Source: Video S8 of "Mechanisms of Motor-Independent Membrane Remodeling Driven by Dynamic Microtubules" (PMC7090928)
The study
The authors use purified components, with no cells, to ask how proteins that bind microtubules and their ends can link membranes or beads to growing and shrinking microtubules, and what forces such links can bear.

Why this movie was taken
It belongs to the optical trap experiments. A 1 µm glass bead coated with Bio-mCherry-MTLS, a protein fragment that binds microtubules and the end-binding protein EB3, is held in a soft laser trap (about 0.005 pN/nm) and placed in front of a growing microtubule tip. Microtubules grow from stabilised seeds fixed to the glass, in unlabelled tubulin at 25 °C. The paper's text and legends disagree on whether this recording contains EB3. Single panel, label-free DIC (grey), no fluorescence; taken at 15 frames per second, with every 10 frames averaged. The printed clock runs from 0 to 226.25 s, about 1.2 s per movie frame. Scale bar 5 µm. The paper does not identify the bright striped line beside the bead.

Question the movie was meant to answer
Does the bead's position change over time in the presence of a dynamic microtubule, and if so, how and in which direction?

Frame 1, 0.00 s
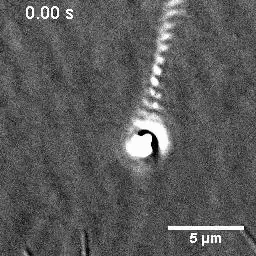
This is a minimal system for asking whether a microtubule tip can carry a cargo using binding proteins alone, with no motors and no cell. Tubulin dimers add to stabilised seeds on the glass, and the resulting microtubules switch between slow growth and rapid shortening as their GTP-tubulin is hydrolysed. The bead carries many MTLS fragments, which can bind the lattice directly and, if EB3 is present, can also be drawn to the growing end, where EB3 prefers to bind. Growth could therefore pull the bead forward through tip binding or push it by direct contact, while shortening could drag it back. The trap acts as a weak spring: at 0.005 pN/nm, a 200 nm displacement means about 1 pN, so bead position reports force.

At time zero the bead sits alone as a strongly refracting sphere, and one frame cannot tell whether it is already attached. No microtubule can be traced to it, although its glare could hide a tip. Thin rods at the lower edge of the field, well away from the bead, are probably seeds or microtubules. The striped line beside the bead is too bright and too regularly banded for a single microtubule; it may be an optical pattern, so I do not take it as the bead's track. This position is the baseline.

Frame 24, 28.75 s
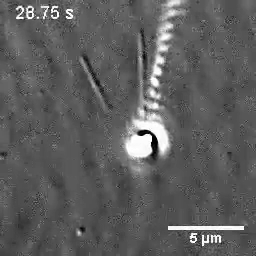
The experimenters have brought a microtubule to the trapped bead. The microtubules that lay at the lower edge of the field kept their relative arrangement as they swept past the bead between about 10 and 19 s, so the glass moved under the trap and this is not growth. A smaller shift by about 24 s left one microtubule running into the bead's halo. The bead stayed put while the glass travelled micrometres, so the trap holds it and it was not stuck to the surface.

The striped line also stayed fixed while the glass moved, which rules out a surface-fixed filament and supports an optical origin.

Since then the bead has shown no clear displacement, so any net force along the microtubule is too small to resolve here, well below a piconewton. The tip is hidden in the bead's glare, so MTLS may already have bound it, or the two may simply be close. Fading contrast along the microtubule near the bead may mean that this part rises out of focus.

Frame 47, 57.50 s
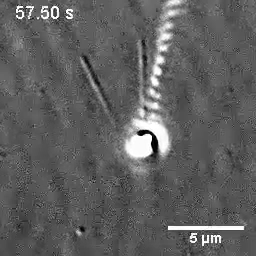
Two microtubules now show dynamic ends, but neither has measurably moved the bead. The neighbouring microtubule, lying obliquely, adds tubulin at its bead-facing end. It lengthens by roughly 0.9 µm, mostly after about 47 s, while its other end stays fixed, so this is growth and not another shift of the glass. Its faint tip now reaches the edge of the bead's halo, making it a second candidate to meet the MTLS coat.

The microtubule already running into the halo changes at its far end, which extends by about 0.6 µm until 42 s, at roughly 0.04 µm/s, and holds until 46 s. It then loses about 1.1 µm by 50 s, more than half of it within the first frame interval (at least 0.5 µm/s), and stops. This is a catastrophe, the switch to rapid shortening, perhaps halted at the stable seed. Its polarity is unknown, so the visible end may be either plus or minus. Because the loss is at the end away from the bead, it need not pull on it. The bead's steady position gives no sign of a sustained load, but does not exclude binding.

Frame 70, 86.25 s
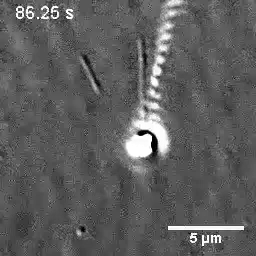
The neighbouring oblique microtubule undergoes catastrophe, and its shrinking end leaves without carrying the bead. Its faint bead-facing tip stays at the edge of the halo until about 67 s, but by 72.5 s roughly 2 µm of polymer has gone. That is at least 0.4 µm/s, far faster than its earlier growth, as expected when a GTP cap is lost and protofilaments peel apart. Shortening then stops, and the remaining piece, a little under 3 µm, keeps its length to 86 s without regrowing; it is probably mostly the stabilised seed.

The bead shows no sustained displacement toward the retreating tip. A firm end attachment should have dragged it against the soft trap, so the tip probably never bound the MTLS coat, or bound too weakly to hold; a brief tug could have been missed. This weakens that microtubule as a partner.

The microtubule running into the halo barely changes, and its far end stays near where it stopped, consistent with a stable seed there. Its hidden end may still contact the bead.

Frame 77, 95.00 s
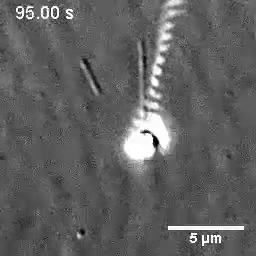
The bead stays quiet for most of this interval, then its image changes abruptly in the last frame. The glass drifts by about 0.2 µm around 88 s, carrying both microtubules without clearly changing their visible lengths, so this is neither growth nor shortening. The trapped bead does not follow, so any link through its MTLS coat is too weak, too mobile or too slack to drag it visibly.

Between 93.75 and 95.00 s the bead's bright body and halo broaden and its dark rim narrows, with no comparably clear displacement along the microtubule. The microtubules remain sharp, arguing against a simple loss of focus. The bead may have moved along the optical axis, where a microtubule rising into the halo could push or pull it, or jumped sideways while the frames were averaged. A second particle entering the trap is also possible. One frame cannot give a direction or force; whether the change persists will help separate these explanations.

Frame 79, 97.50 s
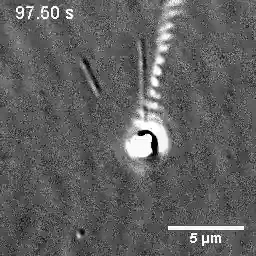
The bead returns to the trap's centre, or very near it, so whatever altered its image was temporary. Its bright body broadens further until 96.25 s, spreading away from the microtubule, then by 97.50 s shrinks back and the dark rim widens again. Because the rim hardly moves while body and halo swell on opposite sides, this looks more like motion along the optical axis than a slide along the microtubule.

A free bead in this trap should relax within tens of milliseconds, so a change spanning two averaged frames needs a lasting cause. A brief push or tug from the hidden tip, then release, would fit; so would a particle passing through the trap, though one captured there should have stayed. Growth alone is probably too slow for so abrupt an onset. Both microtubules keep their visible lengths, so nothing links this to tip dynamics. The background turns grainier in the last frame, so an image-processing contribution remains possible.

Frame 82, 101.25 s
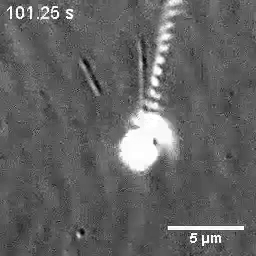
The bead is disturbed a second time, more strongly, so the return to baseline at 97.50 s was only a pause. It is quiet until 98.75 s; by 100.00 s its body widens and the dark rim breaks up, and by 101.25 s body and halo have swollen until the rim is nearly gone. The swelling is roughly centred on the trap, so it shows no clear net movement along the microtubule.

The visible parts of both microtubules stay sharp and keep their lengths, arguing against a stage or focus shift. The bead may have moved along the optical axis, where traps are usually weaker, perhaps driven by the hidden tip. But the fastest growth seen here, about 0.1 µm/s, would add only some 0.25 µm in 2.5 s, probably too little unless a strained contact slipped. A second bead or particle entering the trap now looks at least as likely, and a lasting change would favour it. No force can be read from this.

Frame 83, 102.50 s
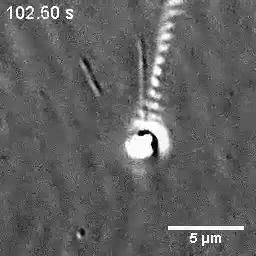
The trapped bead has recovered within one frame interval, so its second disturbance was also temporary. Its swollen image contracts, its dark rim reappears, and its body again sits near the trap centre. This weakens my suggestion that a second bead had been captured, because a captured bead should have stayed. Two explanations remain: the bead made a brief excursion, probably along the optical axis, and the trap restored it, or a particle passed through.

The faint patch just beyond the bead, on the side away from the microtubule, is again as bright as it was at the start. It belongs to the bead's own optical pattern, so its return shows the bead back at its usual position and height, and is no sign of a departing particle.

Both microtubules keep their visible lengths and positions, so no visible growth or shortening accounts for the recovery. If the hidden tip did hold or push the bead, that contact has probably released or slackened, but no binding or release is visible.

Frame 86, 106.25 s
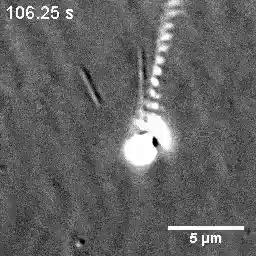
The glass moves under the trap again, carrying the microtubule about 0.6 µm toward the bead, and the bead's image then changes a third time. Both microtubules and a speck on the surface shift together, mostly by 105.00 s, so this is stage movement and not growth. The bead stays unchanged through 105.00 s. By 106.25 s its body has swollen and its edge extends away from the microtubule, while the halo expands toward it and the dark rim nearly vanishes.

The timing suggests that the microtubule, driven forward by the stage, pushed the bead, probably partly along the optical axis. Opposite expansion of body and halo does not fit a simple slide along the microtubule. The two earlier disturbances had no comparable stage shift, however, so coincidence or a change in bead height remains possible. That the bead did not follow the first 0.45 µm of stage travel shows that it was not stuck to the glass at that point.

No force from tip growth or shortening can be inferred.

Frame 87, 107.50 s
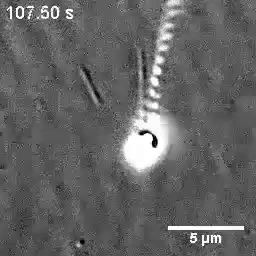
The bead is still disturbed, although part of its dark rim has reappeared close to its usual place, so it may be starting to settle back toward the trap centre. Its bright body remains swollen and now merges with the halo on the side away from the oblique microtubule. Blocky image compression there makes the outline unreliable, so I read no direction or force from it.

Neither microtubule visibly moves, changes length or bends. If the earlier stage shift had simply wedged the microtubule against the bead, the load should persist while the glass stays put; a returning rim would then require the contact to slip or the hidden tip to give way. This is the third disturbance in about 12 s, and the first two occurred without a comparable stage shift, which weakens my stage-push explanation. A shared cause seems likelier: probably repeated axial excursions of the bead, perhaps through intermittent contact with the hidden tip, or particles crossing the trap. Binding through MTLS remains unproven.

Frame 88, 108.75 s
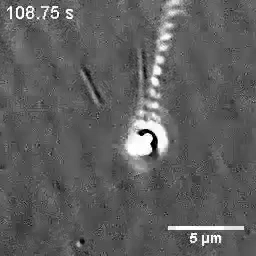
The third disturbance ends, but the bead does not return to quite the state it had before. Its swollen body contracts, the dark rim is restored and the halo separates again, with the bead less than 0.1 µm from its earlier position, slightly toward the microtubule. After the first two disturbances the bead recovered the same image it had shown since the start. This time its bright body is smaller and has a different outline against the rim, so it has probably settled at a slightly different height or orientation, as contact with the microtubule or the glass would cause. Both microtubules keep their visible lengths and positions, and the glass has not moved back.

The three disturbances each span about two frames and begin roughly 5 to 6 s apart, which suggests a deliberate or recurring cause rather than chance particles. In a closely related trap assay, experimenters tested whether a coated bead had bound its microtubule by switching the trap off (PMC5940359). Three brief releases of this trap would fit the rhythm and the quick recoveries, but nothing in the movie reports the laser, so this is a guess. Repeated axial excursions, or catching and release of a hidden tip by MTLS, remain possible. No binding is visible.

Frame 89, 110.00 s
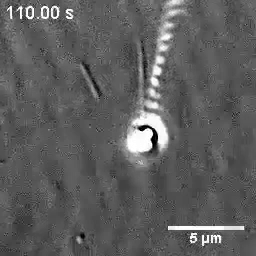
The bead makes its first clear sideways move, about 0.3 µm toward the microtubule, probably because a link is pulling it. The glass has shifted back by roughly 0.4 µm, shown by both microtubules and the surface speck moving together, so the stage supplies the motion rather than tip growth or shortening. The bead's body, rim and halo shift together with little change in form, unlike in the three disturbances, and keep the altered outline they took on at 108.75 s.

Fluid drag at this speed should displace a trapped bead by only nanometres. MTLS may therefore have bound the hidden tip or lattice, with slack, slip or compliance explaining why the bead lags the glass. At the nominal trap stiffness, 0.3 µm corresponds to about 1.5 pN. Sticking to the glass or a trap adjustment remains possible.

The bead did not follow the glass near 88 s or up to 105 s, but both of those shifts carried the microtubule toward it and would have slackened a link rather than tightened it. They therefore argue against earlier sticking to the glass, but do not date the attachment to the microtubule. The third disturbance, which left the bead's image changed, is a plausible moment for it.

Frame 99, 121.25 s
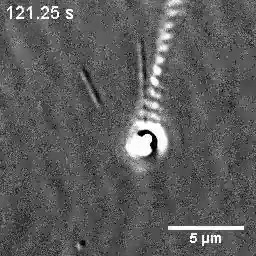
The bead moves back toward its earlier trap position, most likely because a tensioned link slackens. It creeps a little further after 110 s, holds an offset of about 0.35 µm toward the microtubule until 117.5 s, then moves about 0.4 µm away from the microtubule by 121.25 s. The oblique microtubule and surface speck shift about 0.5 µm the same way over the same frames, so the stage again supplies the motion. The bead follows the glass frame by frame in both directions, covering roughly three quarters of its travel, which strengthens the case for a compliant or slipping link. A displacement held for several seconds suggests that it bore a steady load, nominally about 1.7 pN. MTLS bound to the hidden tip or lattice would fit, but so would partial sticking to the glass, or a trap adjustment.

The bead's microtubule regrows at its far end. Measured against the glass, that end gains about 0.5 µm, at roughly 0.05 µm/s. Because the bead stays still for most of this time, the growth does not explain its displacement.

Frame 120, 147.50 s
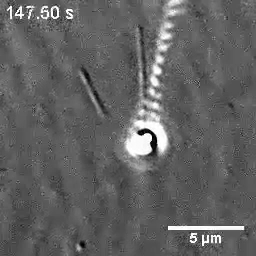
The bead is pulled toward its microtubule while the glass stays still, which makes a shortening hidden end held by MTLS a serious candidate. It stays at its trap position through 140 s, then within one frame interval its body, rim and halo shift together by about 0.14 µm, reaching 0.17 µm at 142.5 s. The surface speck moves by no more than 0.02 µm. The added load is nominally about 0.8 pN. The bead then creeps back by about 0.05 µm by 147.5 s, so the force relaxes only slowly. A small trap or height change could also displace it, but the image keeps its form, which favours sideways motion.

Both visible ends meanwhile grow by adding tubulin. The oblique microtubule gains 0.7-0.8 µm at its bead-facing end, at about 0.03 µm/s, which supports its shortened remnant being mostly stable seed that can nucleate new polymer. The microtubule running into the halo extends about 1 µm at its far end, near 0.04 µm/s, confirming the regrowth. Neither end shortens at 141 s. Growth at the far end should not pull the bead if the lattice is anchored to the glass through its seed, and the oblique tip has not reached the halo. The pull, if it comes from this microtubule, must come from the hidden part.

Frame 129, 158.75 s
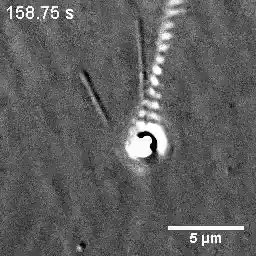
The bead returns from its pull, moving about 0.17 µm away from its microtubule while the surface speck stays put. Half of this comes in one frame interval, between 148.75 and 150.00 s; the rest is a slow drift that carries it about 0.05 µm beyond where it sat before the pull. A link through MTLS that slipped, or a shortened tip that began to regrow with the bead attached, would both return it. In trap experiments with another microtubule coupler, NDC80, beads pulled by shortening tips either snapped back on detachment or moved back gradually as the rescued microtubule grew (PMC5940359). The slow creep before and after the faster step fits a continuing contact better than one clean detachment.

The small overshoot could be a weak push from a growing hidden tip, nominally a few tenths of a piconewton, but no growth is visible there and a drift in trap or bead height would look the same.

Both microtubules keep adding tubulin. The far end beyond the bead gains about 0.5 µm, near 0.04 µm/s, and the oblique one about 0.2 µm toward the bead. The oblique tip nears the halo but shows no contact, so it is an unlikely pusher.

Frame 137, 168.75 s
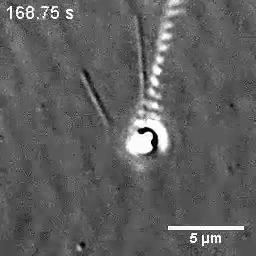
The bead is pulled toward its microtubule again, further than at 141 s and again without help from the stage, so a shortening hidden end held by MTLS becomes the leading candidate. The bead stays still until 166.25 s, apart from a few hundredths of a micrometre of outward drift. Its body, rim and halo then move together, about 0.18 µm by 167.50 s and 0.30 µm by 168.75 s, while the surface speck and the oblique microtubule's fixed end hold their places.

This is about 0.12 µm/s, slower than the free shortening seen earlier (at least 0.4 µm/s); a load or multiple MTLS contacts could slow the end, but that is a guess. Beads carrying another multivalent coupler, NDC80, are pulled against a trap by shortening tips in a similar way and then stall (PMC5940359). The move more than reverses the previous outward shift and adds nominally 1.5 pN, though its net load depends on the uncertain trap centre. Release of a push from the hidden tip could explain part of it, and a trap or height change remains possible.

The far end lengthens by about 0.2 µm, which would not pull a bead on a glass-anchored lattice. The oblique tip keeps advancing at about 0.03 µm/s, without contact.

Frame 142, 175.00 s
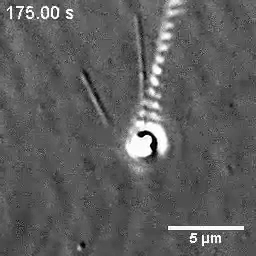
The bead goes back toward the trap after its pull, most likely because the link to the hidden microtubule end slipped or the end regrew with the bead attached. It creeps back by only about 0.03 µm until 171 s, then its body and rim move together a further 0.17 µm away from the microtubule by 173.75 s. The surface speck stays put, so the stage did not do this.

The return cancels most of the preceding move, as expected if a shortening end held by MTLS stretched the trap, nominally by more than 1 pN, and then lost ground. It also weakens the idea that the pull was only a released push, which would now need a second push. A clean detachment should finish within milliseconds. Here the bead lies sharply imaged at an intermediate position at 172.50 s, which argues against a single snap averaged into one frame. The speed, about 0.07 µm/s, is somewhat above the growth seen at the visible ends. In the NDC80 assay such gradual returns accompanied rescue and regrowth of a still-bound tip (PMC5940359), so rescue is a good candidate here, with stepwise slipping as the alternative. A trap or height change is not excluded.

The visible ends do not explain the return, since neither changes clearly before it is complete.

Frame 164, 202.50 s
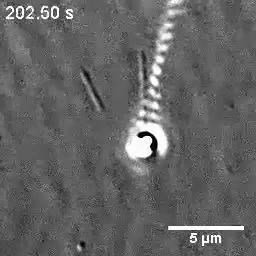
Both visible microtubule ends undergo catastrophe in turn and shorten, yet the bead stays within about 0.05 µm of its trap position. The oblique microtubule goes first, losing about 1 µm from its bead-facing end by 180 s and stopping at roughly 3 µm. That is close to where it halted before, which supports a stable seed there; it regrows by at most 0.2 µm afterwards.

The microtubule running into the halo extends by a further 0.5-0.6 µm at its far end until about 190 s and slips back a little by 194 s. It then loses about 2.5 µm by 197.5 s, at least 0.6 µm/s on average and close to 1 µm/s at its fastest, before halting. Relative to the glass it stops within about 0.1 µm of where the same end halted at 50 s, so this is very probably the edge of its seed.

The unmoved bead shows that shortening at the far end transmits no resolvable force, as expected if the seed anchors the lattice to the glass. The earlier pulls therefore still need the hidden end, or a trap or height change. Because the far end grew and shrank so vigorously, it may be the plus end, leaving the bead near a slower minus end, but this is a guess.

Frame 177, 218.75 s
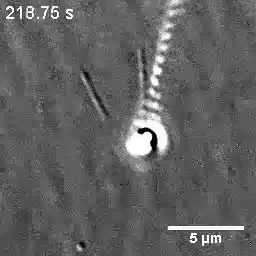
The bead is pulled toward its microtubule a third time without help from the stage, which strengthens the case for a hidden shortening end held by MTLS. The bead stays still through 217.50 s. By 218.75 s its body, rim and halo have moved about 0.2-0.27 µm toward the microtubule, while the surface speck stays put. That is nominally 1.0-1.3 pN of added load. The move takes one frame interval, so its speed was at least about 0.2 µm/s, faster than the pull at 166-169 s and possibly as fast as free shortening.

If all three pulls come from the hidden end, the coat kept or regained its grip after the earlier returns. The end itself remains unseen, and the bead's slightly unequal shift at different edges leaves room for a height or trap change. Whether the displacement holds or springs back is the next test.

The visible ends do not explain the pull. The oblique microtubule regrows from its probable seed, gaining about 0.6 µm without contacting the bead, and the far end lengthens by no more than 0.3 µm.

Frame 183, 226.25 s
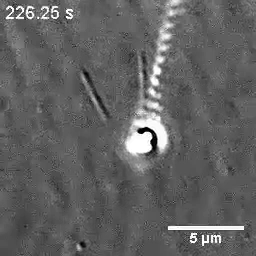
The bead keeps the position it reached in its third pull, so whatever drew it toward the microtubule still opposes the trap when the recording ends. It settles a few hundredths of a micrometre further by 220 s, about 0.3 µm from where it sat before the pull, and then stays within 0.02 µm. After the pull at 166-169 s it returned within about 5 s, and after the one at 141 s it crept back over a similar time to this; here there is neither spring-back nor creep. If MTLS holds the hidden end, that end has probably stopped shortening, stalled under load or reached the stable seed, while the coat bears nominally 1-1.5 pN. A lasting height or trap change would also hold steady, so this test does not settle the cause.

The oblique microtubule gains at most 0.2 µm without contact, and the far end gives back a few tenths of a micrometre by 222 s, ending near its probable seed.

Overall, the bead moves both toward and away from its microtubule, including three times toward it without stage motion. This fits intermittent pulling, but the decisive tip is never seen.

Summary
Tubulin adds to stabilised seeds, and microtubule ends alternate between slow growth and fast shortening when their GTP caps are lost. A bead coated with MTLS tests whether binding proteins alone can couple that cycle to a soft trap. By 28.75 s the stage had brought a microtubule into the bead's halo, hiding its near end. Visible ends grew at about 0.03-0.05 µm/s for long stretches and shortened at 0.4 to nearly 1 µm/s (46-50, 67-73, 175-178 and 194-197.5 s), without visibly moving the bead.

The bead stayed within about 0.02 µm of one position until 94 s. Three brief disturbances (94-108 s) then changed its image; after the third it kept a slightly different outline for the rest of the recording. It then followed stage shifts (110 and 118-121 s), suggesting a link to the microtubule or glass. With the stage still, it moved toward the microtubule three times (0.17 µm at 141 s, 0.30 µm at 166-169 s and 0.30 µm at 218-220 s). The first two moves were followed by returns (complete by about 150 and 174 s); the third held to the end. A hidden shortening tip held by MTLS fits all three inward moves but was never seen.

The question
The movie answers this partly. The bead's position does change, in both directions along the microtubule. Compared with 0.00 s, it lies 0.05-0.1 µm farther from the microtubule at 158.75 s and about 0.2 µm closer at 226.25 s; the glass hardly moves between those two later frames. The best evidence for pulling is the three inward moves, nominally 0.8-1.5 pN each. Each starts abruptly and is followed by a slower return or a hold. In trap experiments with another coupler, NDC80, shortening tips pulled beads that then stalled and either snapped back or returned gradually with a regrowing tip (PMC5940359). The cause here remains unresolved: the near tip is hidden, bead height or trap position may have changed, and EB3's presence is uncertain.

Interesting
1. The inward moves did not share one speed: about 0.12 µm/s at 166-169 s, but at least 0.1 and 0.2 µm/s within single frame intervals at 141 and 218 s. Only the first of these is clearly slower than free shortening; load or multiple MTLS bonds might explain it. Low confidence. Faster bead tracking with labelled tubulin, across trap stiffnesses and MTLS densities, would test this.

2. The microtubule running into the halo shortened by about 2.5 µm at its far end (194-197.5 s) while the bead stayed still, and stopped at the same place on the glass as at 50 s. Its seed probably ends there and isolates the two ends mechanically. I am moderately confident of that. The far end may be the plus end, leaving the bead near the minus end, but this is a guess. Polarity-marked seeds, or EB3 imaging if present, would test it.

3. The three disturbances started 5-6 s apart, each lasting about two frames, and only the last left a lasting change. Brief releases of the trap to test binding, as done in a related assay (PMC5940359), would fit, as would axial excursions from tip contact. Confidence in any one cause is low. The laser record, and three-dimensional tracking with uncoated beads, would separate these.

